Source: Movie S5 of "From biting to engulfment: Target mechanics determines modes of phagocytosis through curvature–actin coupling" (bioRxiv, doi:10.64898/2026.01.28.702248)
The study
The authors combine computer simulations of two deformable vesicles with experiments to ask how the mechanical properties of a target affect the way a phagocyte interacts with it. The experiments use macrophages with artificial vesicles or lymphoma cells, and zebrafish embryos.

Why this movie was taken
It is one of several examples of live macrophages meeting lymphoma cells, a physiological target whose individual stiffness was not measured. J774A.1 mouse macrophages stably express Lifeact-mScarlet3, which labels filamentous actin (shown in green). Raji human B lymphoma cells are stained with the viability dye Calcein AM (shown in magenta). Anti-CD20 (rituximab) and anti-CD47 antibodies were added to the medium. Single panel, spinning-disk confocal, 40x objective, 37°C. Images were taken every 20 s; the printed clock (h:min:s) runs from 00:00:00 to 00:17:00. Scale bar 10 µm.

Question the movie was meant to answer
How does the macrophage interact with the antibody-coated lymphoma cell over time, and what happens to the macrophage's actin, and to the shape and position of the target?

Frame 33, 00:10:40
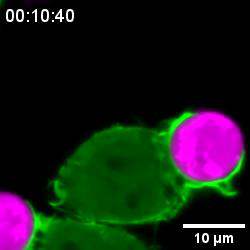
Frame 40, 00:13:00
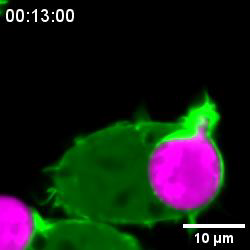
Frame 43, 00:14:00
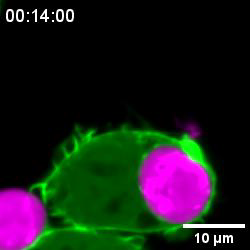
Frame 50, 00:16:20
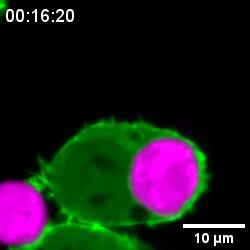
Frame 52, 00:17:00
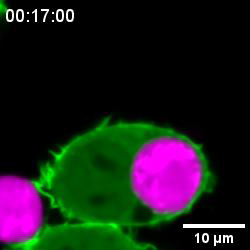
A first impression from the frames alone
Cup closure appears to trim the lymphoma cell and leave a calcein-filled scrap outside. Frames: the target is drawn into a round body with a narrow neck inside a dense actin collar (12:40-13:00). At 13:20 actin separates the body from the neck, and a dim calcein-filled piece lies outside in line with it, still there at 14:20. The body stays strongly calcein-bright. Inference: the closing rim cuts off a protrusion while the target is kept whole and reseals, the reverse of trogocytosis. This would be an intermediate outcome between whole engulfment and nibbling. The link is uncertain because this cell also makes blebs and loose pieces earlier.

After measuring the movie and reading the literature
Engulfing macrophage seems to snip its prey's tip
In one filmed engulfment, a macrophage squeezed one end of a live lymphoma cell into a thin neck as its mouth of actin closed, and within 20 seconds a small dye-filled piece lay outside while the main body stayed inside; this is most likely a cut-off tip, but it was seen once and in a single optical plane.

The tests that would settle this, 3D separation, a membrane label, dye entry and inhibitors, cannot be run on this dataset. What follows is one event in one plane (n = 1 of 1 closure over a live cell).

The event is there in the pixels. From 11:40 the far end of the Raji cell is drawn out within the converging actin cup; its long axis reaches 15.2 µm, then the body rounds up while a neck about 2 µm wide remains in a saturated actin collar at 12:40-13:00. Twenty seconds later a dim two-part piece lies beyond the collar, where actin is near zero. It stays for five frames, 13:20-14:40, and fades. The calcein bridge between piece and body, 129 and 119 while the neck was visible, drops to 17 and then stays between 3 and 22. Bright actin far from any target gives false magenta with a 99th percentile of 15-50, so no bridge is detectable in the plane.

Is the piece the severed tip? In favour, nothing was seen there in the frames before, it appears in the interval when the neck disappears, its signal (14-16 thousand) is similar to the neck's (13.6-19.9 thousand), and it exceeds earlier detached pieces (2-6 thousand). Against, this cell blebs throughout and sheds pieces in 5 of 40 earlier frames without any closure. The piece starts 4.4-8.7 µm from the body although the neck had reached only 3.6 µm, so it was squeezed outward or came from another plane. At a low threshold it merges with the body in frames 41 and 43, and a dot inside the collar may still have been attached in frame 41. I put severing at about 60%.

That the body is 'kept whole and reseals' is not tested. Its size and brightness hold, which excludes a gross leak, but a third of its pixels are saturated. That actin does the cutting is inferred from position and timing. No general 'intermediate outcome' can be claimed from one event, and no other opened movie shows closure over a live cell.

The source paper presents this movie as whole-cell engulfment in Fig. 7D; the 12 min panel shows the narrowing tip, the scrap frames are skipped, and my keyword searches of text and SI found no mention. The principle is known: Dictyostelium severs budded yeast at the neck and leaves the outer part, and macrophages squeeze uncuttable beads into dumbbells. What may be new is a macrophage doing this to a live lymphoma cell.

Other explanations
1) Bleb squeezed out through the closing mouth but still tethered out of plane, then pulled in or lost from focus: about 22%. For: blebbing throughout, scrap stays beside the plug and fades in 40-60 s, bridge of 17-22 in frames 41 and 43, merged with the body at threshold 15. Against: bridge no higher than actin background, 3-6 in frames 42, 44 and 45. 
2) Pre-existing bleb or loose piece entering focus by coincidence: about 15%. For: loose pieces in 5 of 40 earlier frames, bleb at the top in frame 31, and position beyond the neck's reach. Against: appears in the interval when the neck vanishes, near its line, larger in signal than earlier loose pieces. 
3) Image artefact: under 3%. Actin is near 0 at the piece, and it moves smoothly for five frames.

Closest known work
Nearest: PMC3022777 (opened, passages read). Dictyostelium builds actin at the neck of a budded yeast, severs it, ingests the lobe met first and leaves the outer part. Same: actin at a concave neck, part in and part out. Left as new: a mammalian macrophage and a soft live tumour cell, where the neck forms during closure and almost all of the target is kept; n = 1. 
PMC8585483 (opened, passages read): macrophages squeeze IgG beads into dumbbells, with myosin-II rings in partial-eating attempts, a role for myosin II in closure, and popping inward or outward. The beads cannot be cut. 
PMC12716991 (opened, passages read): low target tension favours trogocytosis, high tension phagocytosis; the fragment goes inside. 
PMC8053999 (not opened, search abstract): macrophages fold and damage hyphae. 
PMC9536838 (not opened, search abstract): worm germ-cell lobes are eaten by neighbours; opposite polarity.

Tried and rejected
Body-area loss at separation: 2-5%, within normal variation, not used. Calcein as a leak or resealing test: no step, but saturated and single-plane. Census of loose pieces in movies 6 and 7: dominated by edge cells and haze; in movie 7 it found the small older inclusion in some frames but not the main bite, so its blanks do not count. Movie 2 as a negative control: label and projection differ. Bridge test as proof of scission: it shows only in-plane separation; its positive control is the neck itself at 119-129.

